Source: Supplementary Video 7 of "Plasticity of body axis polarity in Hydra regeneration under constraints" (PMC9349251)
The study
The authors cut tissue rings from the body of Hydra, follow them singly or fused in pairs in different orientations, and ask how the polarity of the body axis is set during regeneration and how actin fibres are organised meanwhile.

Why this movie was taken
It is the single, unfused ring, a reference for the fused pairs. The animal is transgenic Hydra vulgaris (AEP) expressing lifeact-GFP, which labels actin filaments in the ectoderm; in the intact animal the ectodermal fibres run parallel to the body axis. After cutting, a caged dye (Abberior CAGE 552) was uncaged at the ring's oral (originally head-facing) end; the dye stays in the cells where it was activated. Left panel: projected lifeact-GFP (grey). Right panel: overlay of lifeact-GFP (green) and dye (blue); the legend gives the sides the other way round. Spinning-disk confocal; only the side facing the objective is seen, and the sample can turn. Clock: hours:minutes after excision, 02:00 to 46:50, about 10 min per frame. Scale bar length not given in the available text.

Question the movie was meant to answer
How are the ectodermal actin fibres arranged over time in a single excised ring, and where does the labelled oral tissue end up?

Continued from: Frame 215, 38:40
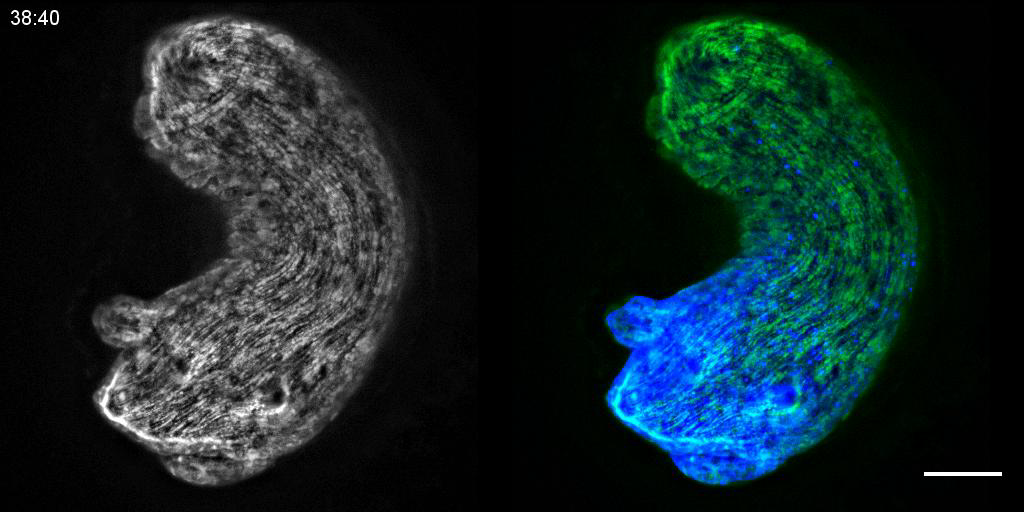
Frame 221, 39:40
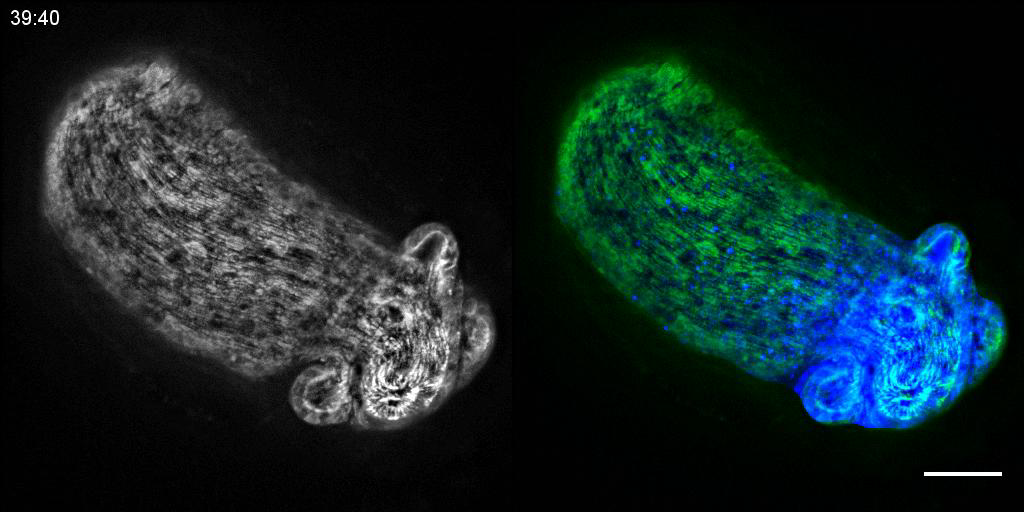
The regenerated ring now has a head with at least three tentacle buds, set around a distinct oral dome. At 39:20 two dye-bearing buds flank the dome while a third lies beyond it, and at 39:40 three again project around it; this supports the extra bud suspected at 38:40. A small ring-like patch nearer the column may be another bud site.

At 39:00 and 39:20 axial fibres run through the dye-bearing tissue and converge on an actin-rich oral tip, the probable hypostome, so axial order extends to this pole. By 39:40, within 10 minutes, the oral dome became narrow and densely actin-rich, its fibres curving around a focus with short radial strands at the edge. The head has probably contracted and tilted toward us; a mouth opening is not evident.

The column uncurled by 38:50, bent again at 39:00, straightened, then bent mildly at 39:30 and the opposite way at 39:40, with parallel fibres throughout. Alternating one-sided muscle contraction fits, though rolling contributes.

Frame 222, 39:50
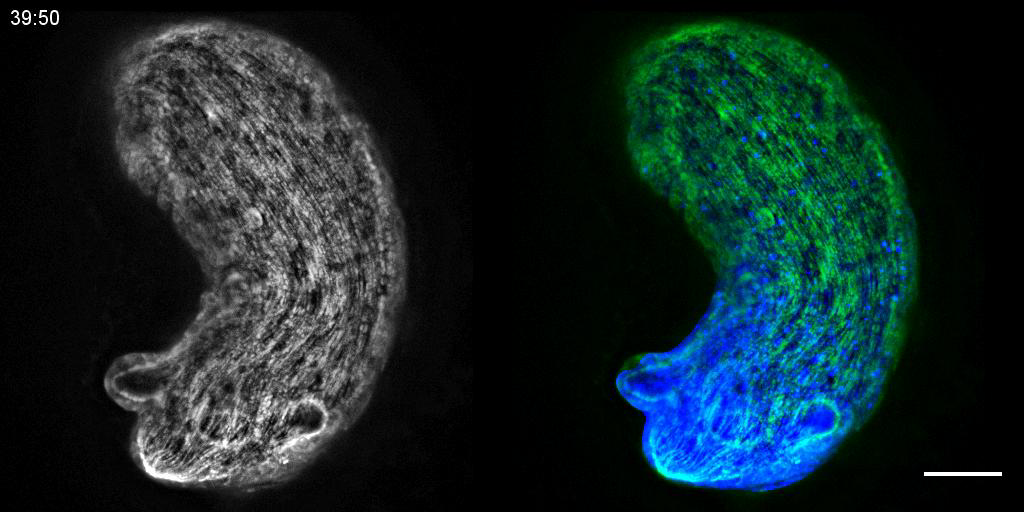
The regenerated column has curled into a strong C within 10 minutes, and its bend has reversed relative to the aboral–oral direction. Its length along the curve and its width changed little, so this looks like one-sided contraction of longitudinal ectodermal muscle rather than whole-body shortening or fluid loss. Parallel axial fibres follow the curve into the dye-bearing tissue, and the concave wall is puckered, as compressed tissue would be. The head's view changed too, so rolling probably contributes.

The oral dome has also relaxed or turned side-on: the narrow, densely actin-rich form of 39:40 is gone, and the dome is broad, with fibres running obliquely toward a bright oral edge. That compact form was therefore a passing posture or viewing angle, not a new structure. One dye-bearing bud projects on the concave side and another, rim-bordered and hollow, lies near the convex side. Fibres curve around a possible third site between them, but I cannot match it to an earlier bud.

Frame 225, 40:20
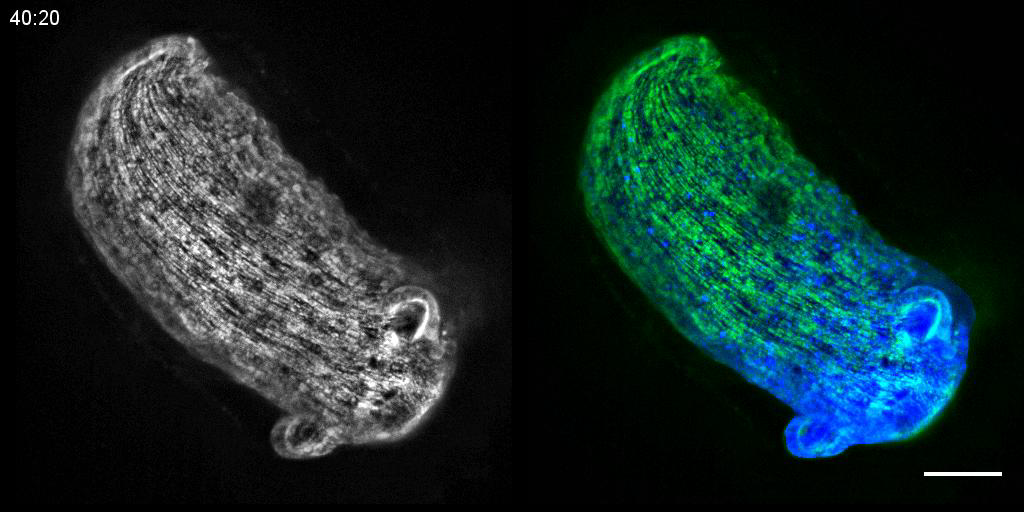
The column has unwound its strong C and then bent the other way, so its longitudinal muscle probably relaxed on one side and contracted on the other. It partly opened by 40:00 and was straight and broader by 40:10. By 40:20 it was slimmer and mildly bent, with the rim-bordered bud now on the concave side and the knob on the convex side. With the buds as landmarks, this is more than rolling, though changing views of the head show that the animal also turned. The concave wall is scalloped, and parallel fibres follow every posture.

At the aboral end, fibres gather toward an actin-rich tip at 40:00 and again at 40:20, supporting the probable foot site as one end of the axial array.

At 40:10 a neck-like narrowing set the head off from the column, and fibres entered a rim-bordered lobe between the two buds. This strengthens the uncertain third site of 39:50, but a fold remains possible because the lobe is indistinct at 40:20.

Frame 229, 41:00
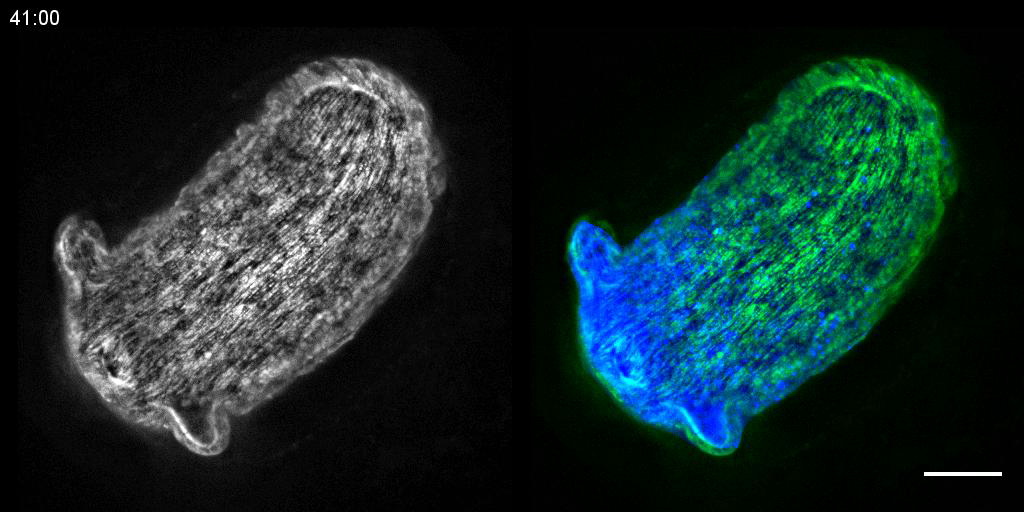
The head now keeps a further bud-like site between its two main buds, while the column continues to bend on one side and release. From 40:30 a small dark pit with an actin-rich border lies between the knob and the rim-bordered bud. It survives every change of posture, with fibres curving around it at 40:50. This makes the uncertain site of 40:10 a likelier early tentacle rudiment than a fold. It sits beside the oral edge, level with the buds, so a mouth is less likely but not excluded. Another dye-bearing bud projects beyond the rim-bordered one at 40:30 and 40:40, so at least four sites are probable.

At 40:30 the head narrowed and column fibres looked short and broken, probably from brief contraction; they were long again at 40:40. The column then slimmed and curved, its concave side scalloped toward the rim-bordered bud as before, and by 41:00 had swung round and become straighter, shorter and broader. Longitudinal muscle probably relaxed on the inner side and contracted on the outer. Axial fibres stayed parallel.

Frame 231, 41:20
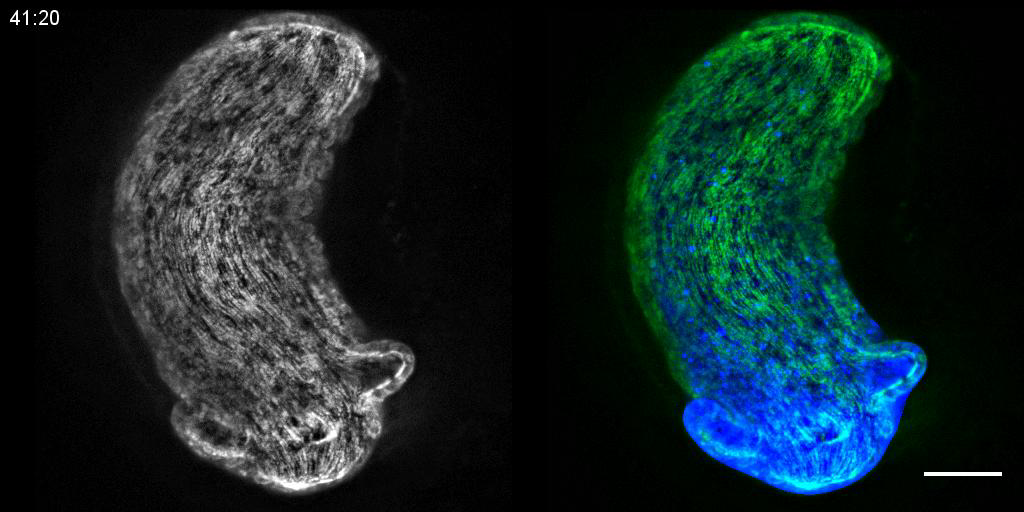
The column swung round and then curled into another C, bending again toward the rim-bordered bud. At 41:10 it was nearly straight, with only a slight wave in its fibres and a neck behind the head. By 41:20 its inner wall was strongly concave and puckered, while parallel fibres followed the curve into the dye-bearing tissue. Its width changed little and its curved length did not fall, so one-sided contraction of ectodermal longitudinal muscle, with relaxation opposite, fits better than whole-body contraction.

The pit between the buds persists, set back from the oral edge at 41:10. Fibres curve around it, and others run from its level across the dome toward the actin-rich oral edge. That position makes a mouth less likely and a tentacle rudiment likelier. By 41:20 the pit looks like a narrow crescent, probably from contraction or tilting of the head. The knob also changed from a pointed projection to a rounded lobe against the convex side; shortening or a turned view could explain this. A further dye-bearing projection beyond the rim-bordered bud is visible only at 41:10.

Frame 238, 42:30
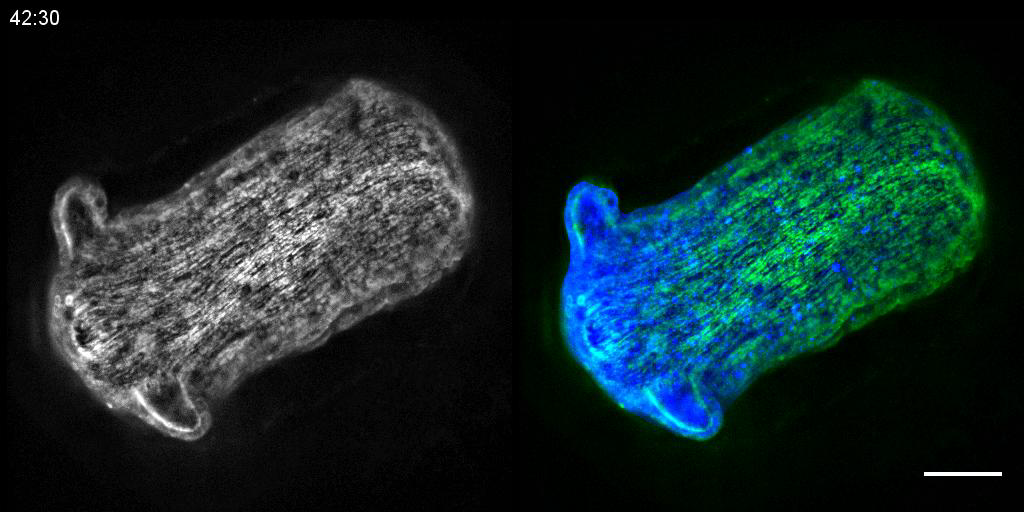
The column keeps curling and releasing, probably by alternating one-sided contraction of its longitudinal ectodermal muscle. By 41:30 the bend had reversed and the aboral end had curled over toward us, showing short fibres running to an actin-rich rim. The column was nearly straight at 41:40, a C toward the rim-bordered bud with a scalloped inner wall at 42:00, then straight and swung round by 42:30. The head's view also changed at 41:30, so rolling accounts for part of that reversal. Parallel axial fibres followed every posture.

The oral tissue now carries clearer tentacle buds: at 41:30 about four dye-bearing sites are visible together, though I cannot match each to an earlier one. From 42:00 the pit is a compact hollow with an actin-rich border. At 42:20 fibres still fan beyond it to the oral edge, so its nearness to that edge at 42:30 probably reflects tilt, and a tentacle rudiment remains likelier than a mouth. Its two neighbours project as blunt, hollow fingers, but lasting lengthening is unproven.

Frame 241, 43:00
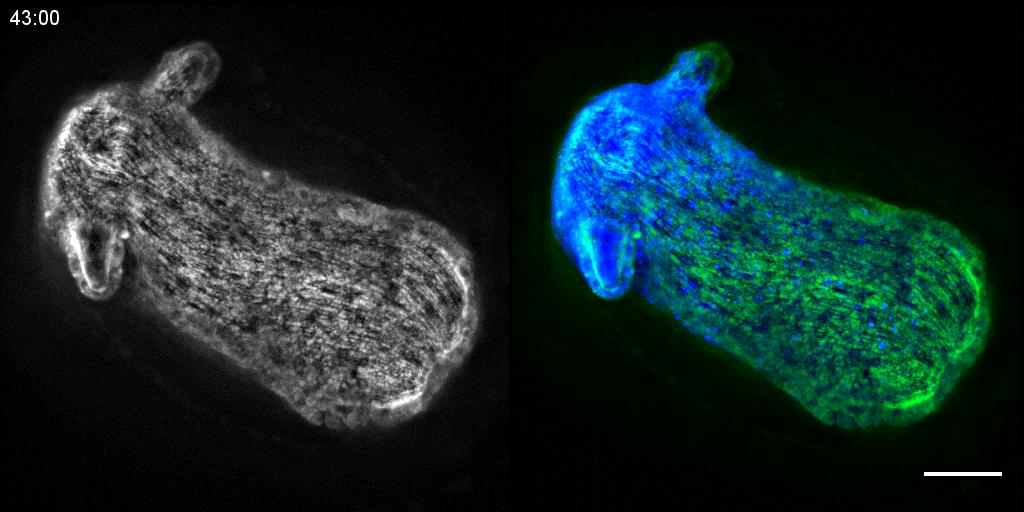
The column went through another one-sided bend and release, this time away from the rim-bordered bud, so its longitudinal ectodermal muscle can probably bend it either way. By 42:40 it had swung round and its knob-side wall had begun to scallop. At 42:50 that wall was strongly concave, and by 43:00 it had straightened and smoothed. Fibres converged on a tapered, actin-rich aboral tip, supporting the probable foot site. At 43:00 that end is broad, with fibres fanning to its rim and looking short nearby, probably from contraction or tilt.

The head rolled too: the likely rim-bordered bud faces us at 42:40 with another dye-bearing lobe beyond it, while the likely knob disappears, then re-emerges as a finger by 43:00. The rim-bordered bud has an actin-rich line inside its surface, where basal ectodermal fibres should lie, and its dye-bearing core is probably endoderm. The pit now appears as a patch encircled by fibres, consistent with a tentacle rudiment seen end-on.

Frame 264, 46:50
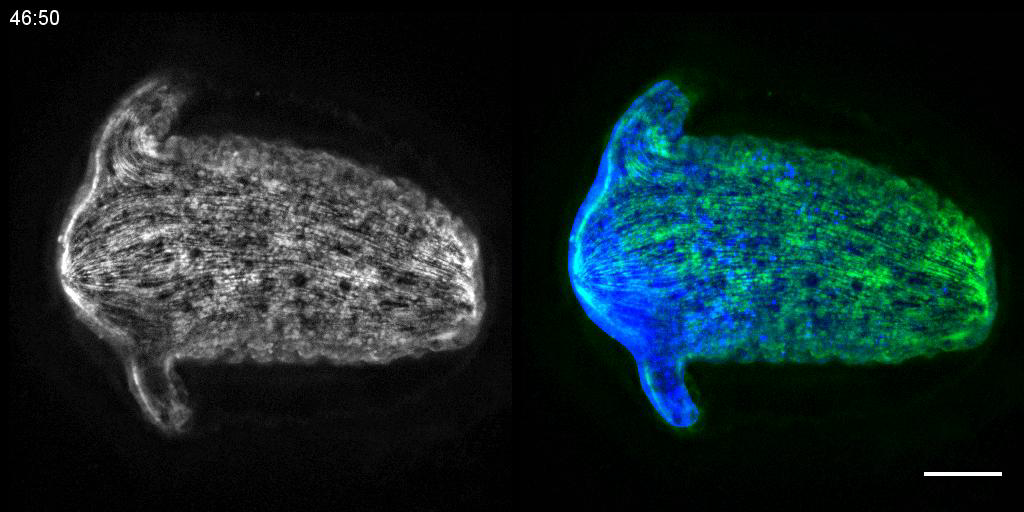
The ring has regenerated into a small polyp whose ectodermal actin converges at both ends of its inherited axis. At 43:40 fibres radiate from a focus on the oral dome with a tiny dark centre, the likely hypostome tip and mouth site, though no open mouth is shown. Four dye-bearing tentacles or buds surround it; one, seen end-on as a hollow ring, is clearly separate from the focus, which supports reading the earlier pit as a tentacle rudiment. By 45:40 one is a long finger, with fibres curving into it from the head.

The column kept curling, straightening and curling the other way, with rolling contributing. At 45:10 the aboral end faced us as a disc of short fibres inside an actin-rich rim, consistent with a basal disc. The body also swelled by about a quarter between 43:00 and 46:00. By 46:10 its projected area had fallen by about 30% in one step: the column was straight, roughly a quarter shorter but hardly narrower, and both flanks were scalloped. All-round longitudinal contraction with expulsion of cavity fluid would explain this, perhaps through the new mouth.

At 46:50 fibres run between the oral focus and the unlabelled aboral tip. Most dye remains in head and tentacles, so the originally oral tissue rebuilt the head; scattered spots in the column remain unidentified.

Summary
A Hydra body-wall ring closed into a hollow sac and rebuilt a small polyp while keeping its original axis. At 02:00 the oral end was open, with actin concentrated at the wound margin; the opening was almost closed by 02:30 and its edges met by about 03:50. The sac then swelled slowly and collapsed repeatedly. At 08:20, 12:20, 15:10 and 21:00 the oral cap was stretched, and within 10–20 minutes the projected area fell by about 35%, 20%, 22% and 27%, probably by fluid loss through the cap; an open gap is resolved only at 08:20. Radial or axial fibres became hard to trace at such moments and then reappeared. A long swelling from 21:20 ended in a drop of a third at 31:20. From 25:30 the body lengthened and shortened reversibly along its axis, and from 28:50 an aboral actin focus was in view. Dye-bearing buds appeared around 32:10–32:50 and one persisted from 34:00, when the column also began to bend, probably through one-sided contraction of ectodermal longitudinal muscle. By 46:50 it had an oral dome, finger-like tentacles and a tapered aboral end, the probable foot.

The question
The movie answers the dye part clearly: labelled oral tissue stayed at its own end and built the head and tentacles (02:00, 19:30, 32:50, 40:20, 46:50), although scattered spots lie in the column. It answers the fibre part mostly. Fibres fan around the oral closure at 14:00 and 19:30, run parallel along the flank from about 19:30, and converge at the aboral pole from 28:50 and at both poles by 46:50. This supports inherited axial alignment. It is not continuous proof: only the facing side is seen, fibres at 02:00 are ambiguous, order was sometimes lost from view, and the aboral pole was hidden until about 28:50. In folding tissue pieces, fibres near cut edges disassemble and re-form [PMC11925399], so the oral fan may be partly rebuilt.

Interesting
First, the future head site was stretched again and again before any head was visible, each time just before a collapse. In regenerating fragments, contraction of ectodermal fibres focuses strain and rupture on this site, and such stretching may feed into head signalling [PMC11925399]; this movie shows the pattern in a ring but reports neither force nor signal. I am confident of the collapses, less so of rupture after 08:20. Faster volumetric imaging with a cavity tracer and a Wnt3 reporter, in normal and raised osmolarity, would test it.

Second, dye-bearing spots are scattered through the flank by about 20:40, when it first faces us, and remain at 46:50. They could be migrating interstitial-lineage cells, or dye-filled fragments engulfed by epithelium. Tracking them with lineage reporters, or in animals depleted of interstitial cells, would distinguish these.

Third, ectodermal fibres curve around tentacle sites and into a tentacle by the end. Local realignment may help shape the tentacle, or simply follow its outgrowth; in other work rings of endodermal muscle processes form as tentacles start to evaginate [PMC5576072], a layer not labelled here. Imaging fibres of both layers with an early tentacle-fate reporter would show which comes first.

